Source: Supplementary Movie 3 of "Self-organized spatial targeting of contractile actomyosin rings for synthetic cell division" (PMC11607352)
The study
The authors enclose purified proteins in giant unilamellar vesicles (cell-sized lipid containers, no living cells). They combine actin, the bundler fascin and the motor myosin II with the bacterial proteins MinD and MinE, which use ATP to bind and leave membranes in repeating patterns, and test how the two systems act together.

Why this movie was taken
It follows one vesicle containing a network of thin actin bundles (a "soft web") linked to the membrane by biotin-neutravidin. Contents: 2.4 µM actin, 0.6 µM fascin, 0.05 µM myosin II, 3 µM MinD, 3 µM MinE, 5 mM ATP and 50 g/L Ficoll70 (crowder). Panels, left to right: EGFP-MinD (green), ATTO647-actin (magenta), merge, brightfield. Confocal time-lapse; the fluorescence panels look like projections of stacks, but this is not stated. The authors note that a membrane out-bud was already present when filming began. Clock hh:mm:ss, about 20 min in 84 frames (about 14 s apart if evenly spaced). Scale bar 10 µm.

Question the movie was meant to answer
How are MinD and the actin bundles arranged on the membrane over time, and what shape does the vesicle have?

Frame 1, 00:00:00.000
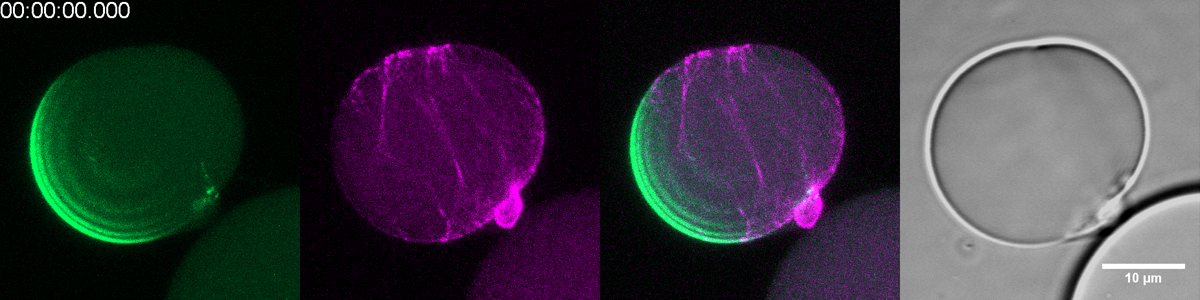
This vesicle is a minimal, non-living model of a cell cortex in which two ATP-powered systems share one membrane. MinD-ATP binds the lipid and recruits more MinD and MinE; MinE then triggers ATP hydrolysis and releases MinD, which recharges in the lumen and rebinds. In other Min reconstitutions this cycle gives waves, pole-to-pole oscillations or near-stationary patches. Fascin bundles the actin, biotin-neutravidin ties it to the membrane, and myosin II can pull on it. The movie tests whether Min patterns and this soft web position each other, and whether together they shape the vesicle.

At the start the system is already polarised. MinD forms a dense cap on one side, while the rest of the membrane carries little; the nested arcs in the cap are probably successive slices of a projected stack, not separate waves. Actin is largely complementary: thin bundles cross the vesicle, and clusters line the membrane outside the cap. The existing out-bud, about 3–4 µm across, is rich in actin, with a little MinD at its base. Myosin contraction may have gathered actin there, possibly helped by MinD displacing membrane anchors, but the bud's formation was not filmed. The 26 µm body is nearly round, but its outline already flattens and bends at the top actin clusters, where little MinD is bound, so anchored actin or myosin tension is the likelier cause of that bend. One frame cannot show whether the cap is stationary or oscillating.

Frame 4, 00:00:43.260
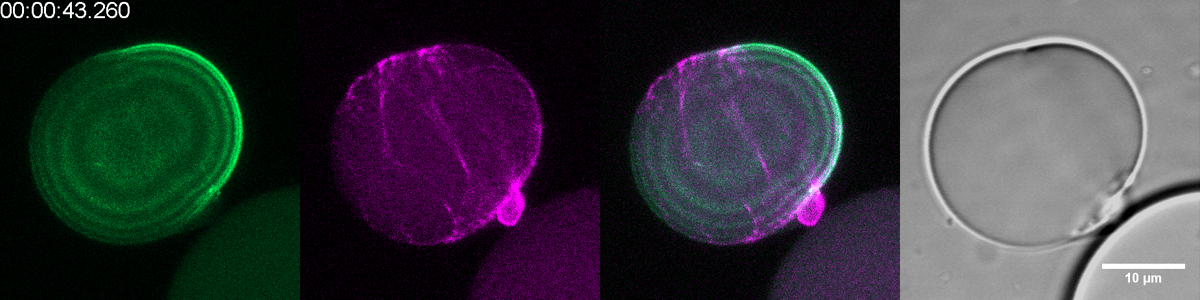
MinD has switched sides, so the cap is a moving Min pattern rather than a fixed domain. MinD first spreads from the cap across the face of the vesicle. By about 29 s it lines both sides at moderate levels, and by 43 s the old cap is nearly bare while the opposite membrane, beside the bud, is densely coated. MinE-stimulated ATP hydrolysis is probably stripping MinD from the old cap while recharged MinD binds where inhibition is low. A pole-to-pole oscillation and a wave travelling around the membrane both fit; the return should help separate them.

The actin web barely responds: its bundles, membrane clusters and actin-rich bud stay in place, and the vesicle outline is unchanged. Tethering and bundling probably hold the web against one Min pass. The complementarity noted at the start was therefore partly a matter of timing, since MinD now coats membrane on the actin-lined side, although the bud itself remains MinD-poor.

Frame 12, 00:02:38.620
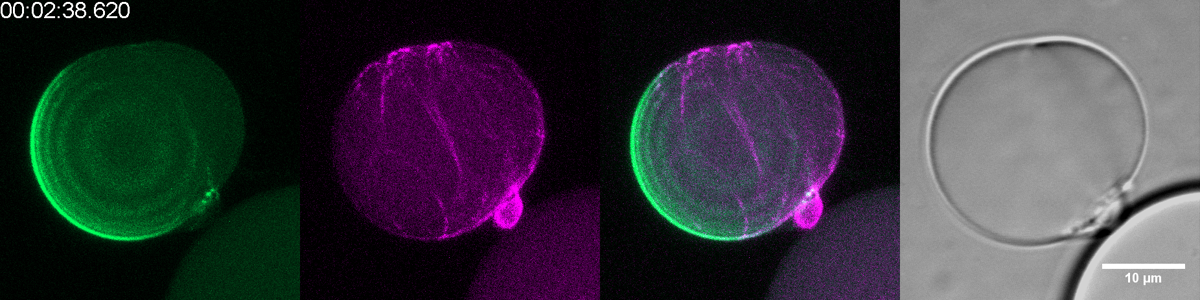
MinD has returned to the first pole, which favours a pole-to-pole oscillation over a wave circling in one direction. This first complete bud-side phase lasts about 1 min 40 s between crossovers; the preceding far-pole phase was cut off by the start of filming, so a full period is not yet measured. MinD builds up beside the bud until the opposite half is bare at about 1:27, and holds that dense cap for about a minute. It begins spreading back over the vesicle face by 1:55, clears most of the bud-side cap by 2:24, and is densely packed at the far pole by 2:39. The long dwell and quick switch fit MinE accumulating until release outpaces MinD rebinding, though MinE is unlabelled.

Bright MinD spots at the bud neck outlast this clearance, probably as protein trapped in folded membrane or aggregates. The bud-side cap ended near the top actin clusters and the bud neck, so actin-rich zones may help set the oscillation axis, but this could be coincidence. The bundles and bud largely keep their positions, and the body stays nearly round, so the soft web outlasts this Min return.

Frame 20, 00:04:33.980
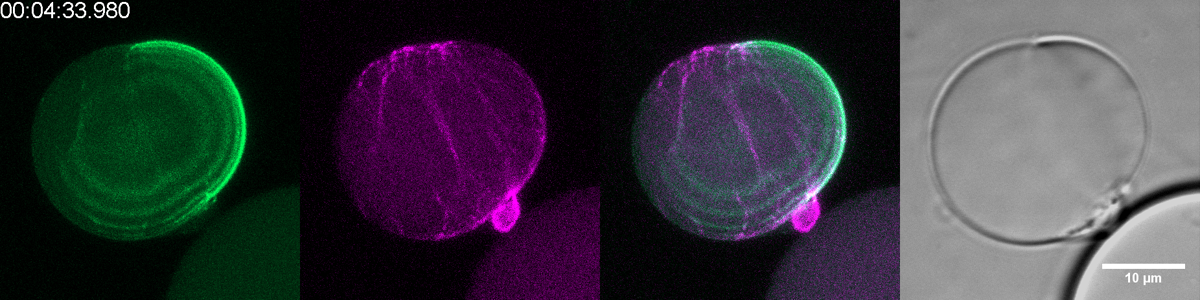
MinD completes another half-cycle, so the alternation between the two poles repeats. The far-pole phase lasts about 2 min 5 s between crossovers, a little longer than the bud-side phase of about 1 min 40 s, and matching bud-side caps at 0:43 and 4:34 put the full period near 3.8 min. With one phase of each and frames 14 s apart, the difference could be a preference for one pole or a gradual slowing. MinD finishes clearing from the vesicle face by 2:53 and stays packed at the far pole through about 3:36. It starts re-spreading at 3:51, reaches both sides by 4:20, and has nearly left the old pole by 4:34. That slow hold and fast switch again fit MinE-driven release.

The bud-side cap again ends sharply at the top actin clusters, and MinD's retreating edge on the face now seems to follow the left-hand actin bundle. The repeat strengthens the case that tethered actin guides Min boundaries, perhaps by crowding the membrane or hindering MinD binding, though projection overlap could mimic this. The bundles, bud and nearly round body persist, so Min cycling is not visibly remodelling the web.

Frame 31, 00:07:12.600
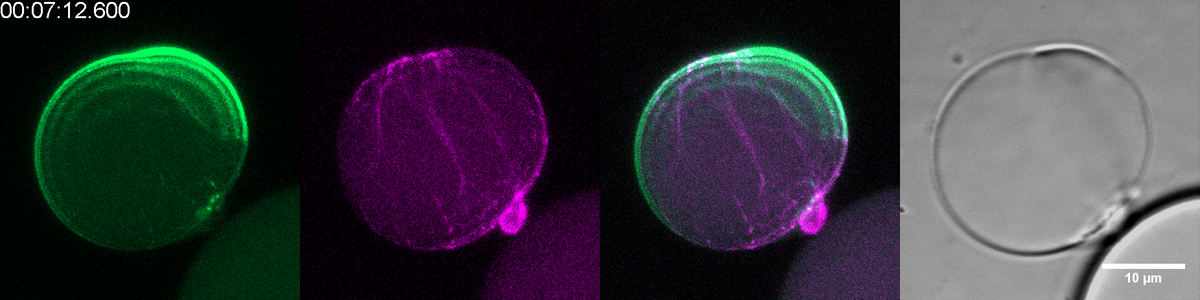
MinD breaks its earlier rhythm: instead of switching straight across between the poles, it shifts sideways around the membrane, so a fixed pole-to-pole oscillation no longer describes the pattern fully. Rotating Min patterns are known from other closed, membrane-lined chambers (PMC5217063), so such a turn need not require actin. MinD leaves the lower bud side between 5:03 and 5:46, exposing the persistent neck spots, and concentrates in a cap on the upper bud side. By 6:44 it crosses the top actin clusters, and by 7:12 it lines the far side while the face stays nearly bare. MinE probably drives release along the lower edge while MinD rebinds ahead of the upper one.

MinD's edge follows the long central bundle at 5:03, then appears to rest along the next bundle toward the bud by 5:46. These successive matches strengthen the idea that tethered actin pins Min boundaries, though the later crossing makes it a hindrance rather than a complete barrier. The web and bud persist. The membrane outline does not measurably change under the dense cap; the shallow bend at the top clusters has been there from the start, whether MinD was near or not.

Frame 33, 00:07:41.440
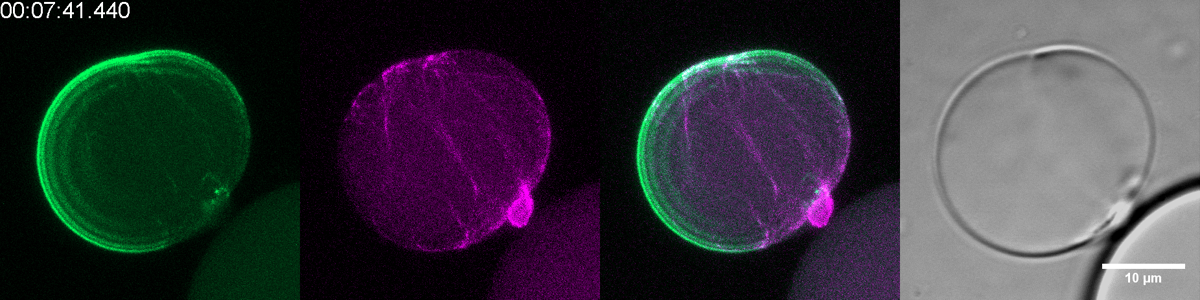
MinD nears the end of its sideways transfer, with most of it now back at the far pole. The old cap's trailing edge retreats up the bud side by 7:27. By 7:41 that cap has thinned to a weak rim, while dense MinD lines the far side and extends toward the bottom. Both ends change together, probably because MinE-driven release along the trailing side frees MinD that recharges and rebinds ahead. This bud-side phase lasted about 3 min 15 s, against about 1 min 40 s for the first one, so the cycle has slowed; the web may be slowing or redirecting the switch, or the Min chemistry itself may be changing.

As MinD clears, a faint MinD line lingers along the bundle nearest the bud, and another along the lower end of the central bundle. MinD probably persists briefly where tethered bundles alter the membrane or impede release; signal bleed-through is less likely, since brighter actin shows no matching line.

The bend beside the top actin clusters keeps the same depth with dense MinD beside it and with MinD gone, so anchored actin probably holds it rather than MinD. The web and bud otherwise persist.

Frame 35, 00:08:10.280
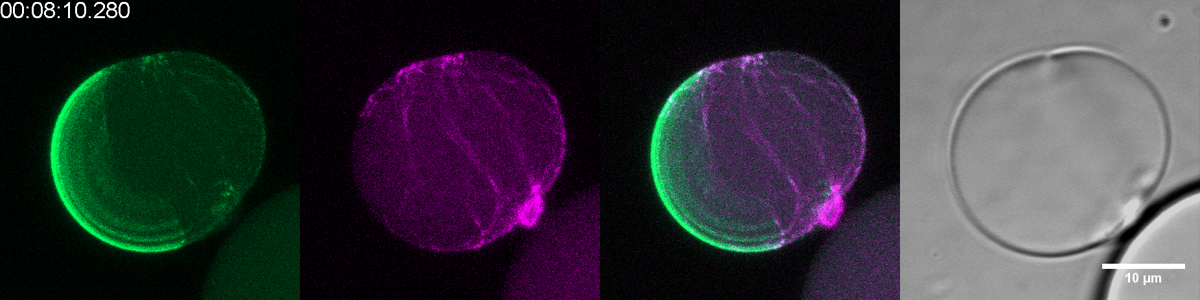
MinD continues shifting around the membrane toward the far side. MinD's trailing edge reaches the top actin clusters by 7:55 and passes them by 8:10, while MinD gathers on the far side and spreads over the lower face. MinE-driven release probably continues along that trailing edge, with freed MinD rebinding in the remaining cap.

MinD's new boundary is strikingly shaped by the web. By 8:10 its upper face edge runs straight along the left-hand bundle, and its lower edge stops sharply at the bundle joining the membrane beside the bud. With edges matching bundles at both ends, chance overlap is less likely, and tethered actin probably hinders Min spread.

The left-hand bundle, which had kept its place, now moves about 1 µm toward the vesicle's middle as MinD loads the far side behind it. MinD may be pushing it, but the vesicle is also starting to drift and may be rolling.

A little MinD lingers as spots and short streaks at the top clusters after the surrounding membrane clears, as at the bud neck, perhaps held in folded or crowded membrane. The bend there persists without a dense cap, again favouring anchored actin.

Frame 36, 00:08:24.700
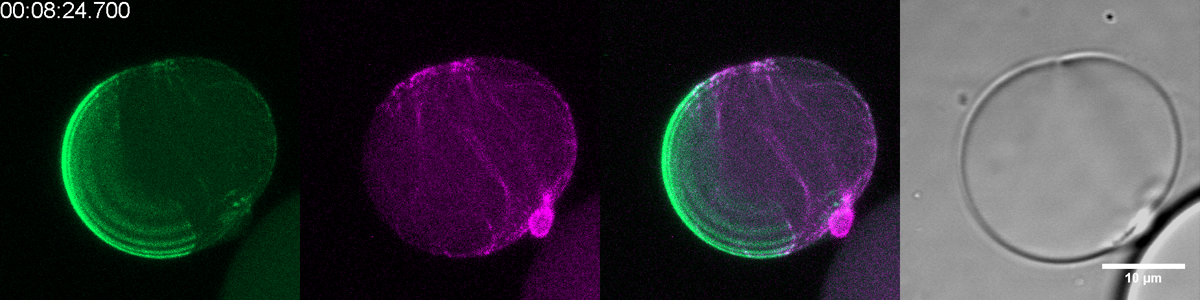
MinD has nearly stopped travelling and is settling into its new cap. The cap's upper end draws back only slightly along the far side, while MinD becomes denser over the lower face. MinD released along the trailing edge is probably rebinding within the cap, where MinD recruits more MinD, rather than extending it.

The web continues to mark both limits. MinD's upper face edge stays straight beside the left-hand bundle, and its lower edge remains an abrupt step where a bundle meets the membrane near the bud. That step holds even as MinD behind it brightens, which supports tethered actin hindering spread. An intrinsic pause in the Min cycle at this position could also contribute, and one interval cannot separate the two.

MinD spots persist at the bud neck and more faintly at the top clusters. The whole vesicle drifts together with its neighbour. Within it, the left-hand and central bundles shift up to about 1 µm toward the bud side while keeping their order, which slight rolling could explain; the bud and nearly round body persist.

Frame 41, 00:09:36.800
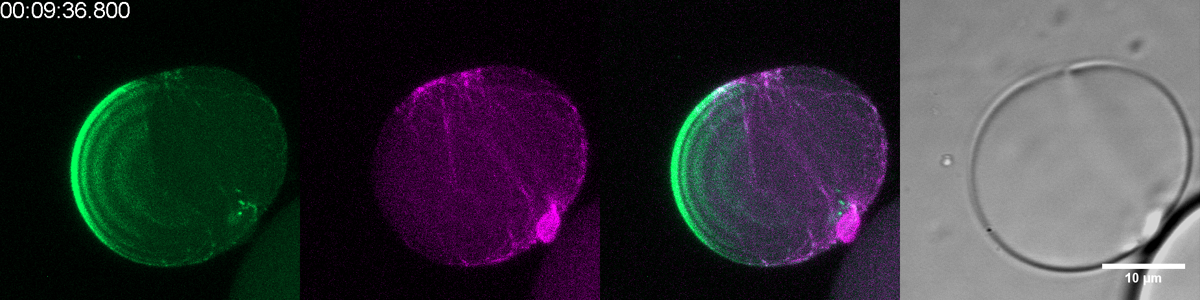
MinD keeps its cap on the far side but shifts its weight upward, a slow turn around the membrane rather than a pole switch. The lower end dims from about 8:54, so the sharp step near the bud fades by 9:22 without MinD crossing it, while the upper end advances about 2 µm along the membrane to the nearest of the top actin clusters. MinE-driven release is probably winning at the lower end, with freed MinD rebinding farther up.

The left-hand bundle and MinD's face edge move together, about 1.5–2 µm toward the vesicle's middle relative to its centre. The central bundle shifts the same way by roughly 1 µm, so part of this could be rolling of the vesicle or sliding of membrane with its tethered actin. MinD driving it is also plausible: in other work, Min waves transported streptavidin anchored to biotinylated lipid (PMC6158289), a tether much like the one here. Either way, an edge that stays with a moving bundle supports a physical link between actin and the Min boundary, without showing which leads.

MinD spots persist at the bud neck. The actin-rich bud looks narrower and lies closer to the body's centre, probably because it is tilting beneath the body, which remains nearly round.

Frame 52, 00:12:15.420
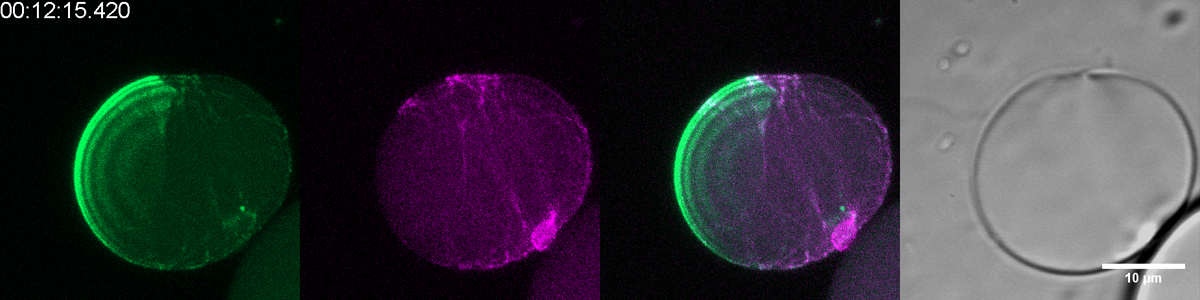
MinD stays in its far-side cap and no longer switches poles, but the cap is slowly creeping toward the top actin. The cap has stayed on the far side since about 8:10, over 4 min, longer than any earlier phase. Its upper end advances about 4 µm along the membrane, while the lower side dims. MinD is presumably still cycling on ATP, with release and rebinding nearly balanced. The web may be stabilising that state, though changing MinE balance or ATP supply could also contribute.

Actin yields as MinD advances. The nearer top cluster is displaced toward the main focus at the kink, a second group is left farther down the far side, and the left-hand bundle moves about another 1.5–2 µm with MinD's edge, more than half of it by 10:05. The central bundle does not follow, so the gap between the two shrinks from about 5.5 to under 4 µm. Rigid rolling cannot close that gap; MinD pushing tethered actin, myosin contraction or both could. MinD gathers in a wedge where the left-hand bundle meets the top clusters, bounded by a sharp edge.

The bend at the top now shows as a small notch on a nearly round body. The bud stays tapered, smaller and tucked closer to the body than at the start.

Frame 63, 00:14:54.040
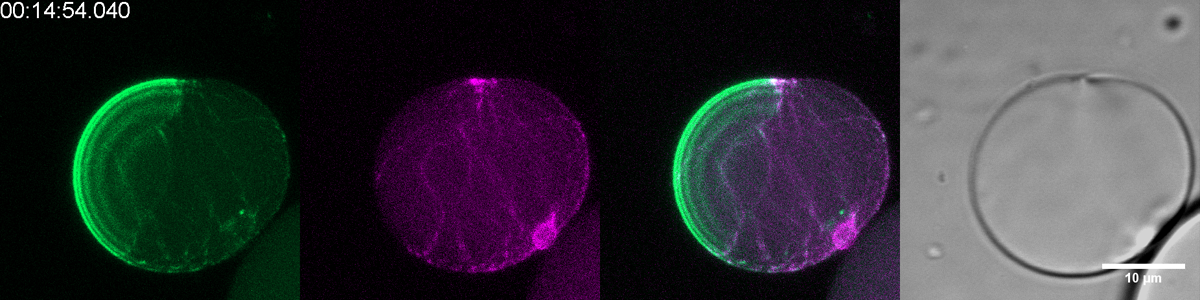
MinD expands along the far side as an actin bundle is swept off that membrane. From about 13:13 MinD concentrates between the top focus and a second actin cluster lower on the far side, dimming beyond it. That cluster is where a bundle meets the rim. It creeps down by about 3 µm from 13:28 to 14:11, then speeds up to about 0.3–0.4 µm/s, and MinD's dense edge stays right behind it until 14:39. By 14:54 the bundle lies curved across the face, lightly marked by MinD, with its lower end near the bottom bundles, and MinD coats nearly the whole far side.

This order of events suggests that the bundle first holds MinD back and MinD then drives it along, as a moving barrier to membrane-anchored molecules; in other work Min waves carried lipid-anchored streptavidin this way (PMC6158289). Myosin could also pull the bundle toward the bud side, with MinD merely filling the freed membrane. Rigid rolling fails, because the bud and top focus stay put. The remaining top clusters compact into one brighter focus.

Around 13:56 the membrane bulges slightly between the two actin sites, with a shallow dent at the lower one, and the body is briefly its least round (axis ratio about 1.08 at 14:25, from 1.05). That dent goes as the bundle moves on, whereas the top kink and bud persist.

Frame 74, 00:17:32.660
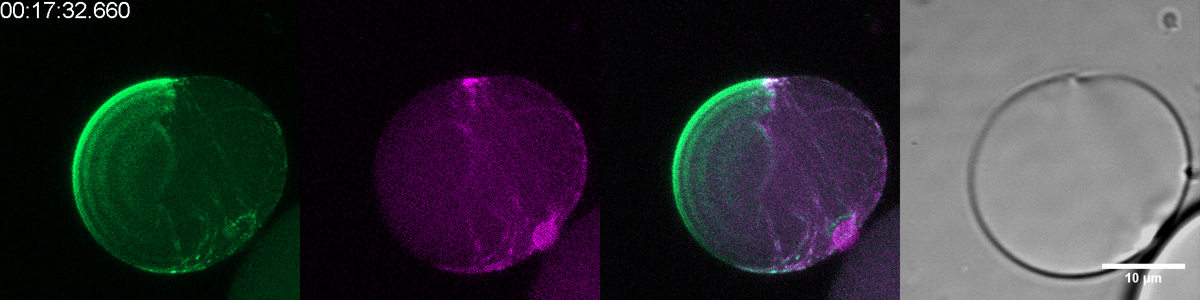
MinD retracts and partly refills on the far side once, without switching poles, while more actin leaves that half. The swept bundle joins the lower ones beside the bud by about 15:10. From 14:54 to 15:51 MinD drops from the lower membrane and the face thins, while the upper cap stays dense; MinE-driven release probably dominates at that end.

MinD then re-spreads behind another boundary. At about 16:20 its lower face edge is a thin, sharp MinD line with only faint matching actin; by 16:49 this line lies as an arc across the far half, and by 17:03 it has merged with the curved bundle as MinD recovers over the face. A very thin bundle swept like the earlier one would explain this, but its actin is too dim to be sure. MinD recovery low on the rim is slight and already fading by 17:32.

The cap's top end stays abrupt at the actin focus. Lower bundles gather near the bud, leaving the far half nearly bundle-free. MinD pushing tethered actin, myosin pulling or membrane flow could each contribute. Faint MinD lines now mark many of the remaining bundles and outline the bud's base. The bud's actin signal is still shrinking, perhaps as it tilts or loses actin. The top kink and nearly round body persist.

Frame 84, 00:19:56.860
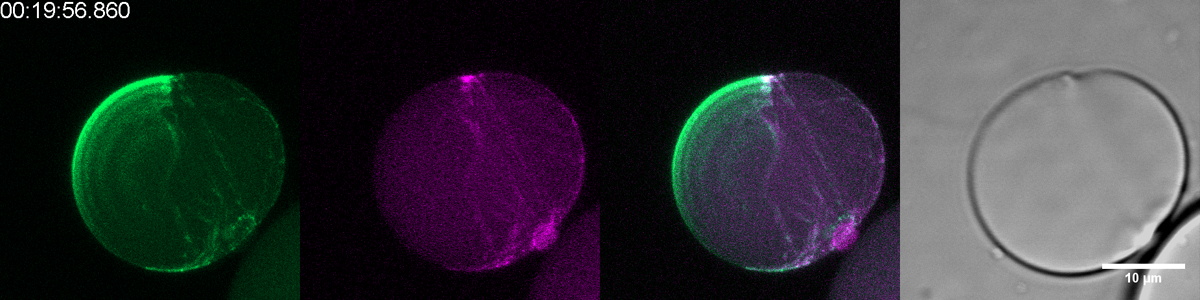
The system ends with its two components sorted into opposite halves. MinD holds the far-side cap without switching poles, while actin occupies the bud-side half, with thin bundles running from the top focus toward the bud, roughly along the border and so across the axis on which MinD first oscillated. MinD is presumably still turning over on ATP, with rebinding favoured where tethered actin is sparse. Its lower end dims slowly, with no new retraction and refill.

MinD's upper edge stays abrupt at the top focus, and its weaker face edge follows the curved bundle, which also keeps its faint MinD line. This persistence supports actin pinning the boundary, while MinD may in turn help keep bundles out of its half by displacing anchors. Slow-down of the Min cycle could also contribute.

The membrane remains kinked at the top focus, without measurable deepening, although the actin there is more compact than ever; this fits local actin anchoring or tension. MinD spots still mark the bud's base. The bud persists but is small and much dimmer in actin than at the start, probably because it has tilted or lost actin to the web, and the nearly round body does not divide.

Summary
This vesicle couples two ATP-driven systems on one membrane. MinD-ATP binds lipid, MinE (unlabelled) is known to trigger its release, and fascin-bundled actin is tethered through biotin-neutravidin. MinD first oscillated between the far pole and the bud side (caps at 0:43, 2:39 and 4:34), with successive phases lasting about 1:40, 2:05 and 3:15. From about 5:00 to 8:10 it travelled sideways around the membrane. It then kept a far-side cap until 19:57, redistributing within it but never switching poles.

The actin web held its place for almost 8 min. As MinD loaded the far side, the left-hand bundle moved 4–5 µm toward the bud side (8:00 to 12:15) and closed on the central bundle. From 13:30 to 15:10 another bundle was swept down the far membrane and across the face, with MinD's dense edge directly behind it, and the top clusters compacted into one focus. MinD and most bundles ended in opposite halves. MinD pushing tethered actin, actin hindering MinD and myosin pulling could each have contributed; rigid rolling cannot explain the later rearrangement. The kink at the top clusters was present from the first frame. The bud persisted but shrank and dimmed, and the body stayed nearly round (axis ratio 1.04, briefly 1.08, then about 1.06), without dividing.

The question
The movie answers the arrangement and shape clearly, but the cause only partly. MinD and actin became largely complementary: MinD switched sides early (0:00 to 4:34), then held the far side while bundles occupied the bud-side half (8:10, 12:15, 19:57), lying across the original oscillation axis. MinD's edge repeatedly ran along bundles or stopped at the top focus. Separation was incomplete, since faint MinD followed many bundles and spots marked the bud's base. The vesicle was a nearly round body with an actin-rich bud and a small kink where bundles converge. One vesicle, without Min-free or actin-free controls, cannot show which system positions the other, and the origins of the bud and kink were not filmed.

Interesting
First, MinD slowed and changed from oscillation to a lasting cap. Reorganised actin may trap the pattern, although ATP loss, changing MinE balance or light damage could do so too. A vesicle with the same contents (Supplementary Movie 1) still switched sides at about 14 min, so the recipe alone does not force this arrest. I am sure of the change, not the cause. Actin-free vesicles, less frequent imaging and ATP regeneration would test this; FRAP would show whether MinD still turns over.

Second, bundles both stopped MinD and moved with its edge, most clearly in the sweep at 14:11 to 14:54 (about 0.3–0.4 µm/s). Min waves are known to transport lipid-anchored streptavidin as a moving diffusion barrier (PMC6158289), and the tether here is similar. I am sure the two move together, moderately confident that MinD pushes. Omitting myosin, varying tether density, or severing bundles by laser would test this.

Third, the kink sat at the actin focus throughout, with MinD beside it, over it or gone, and did not measurably deepen. Actin anchoring or myosin tension may hold it; I am fairly sure of the association, less of the force. Omitting or inhibiting myosin, cutting the focus, and three-dimensional membrane imaging would test this.

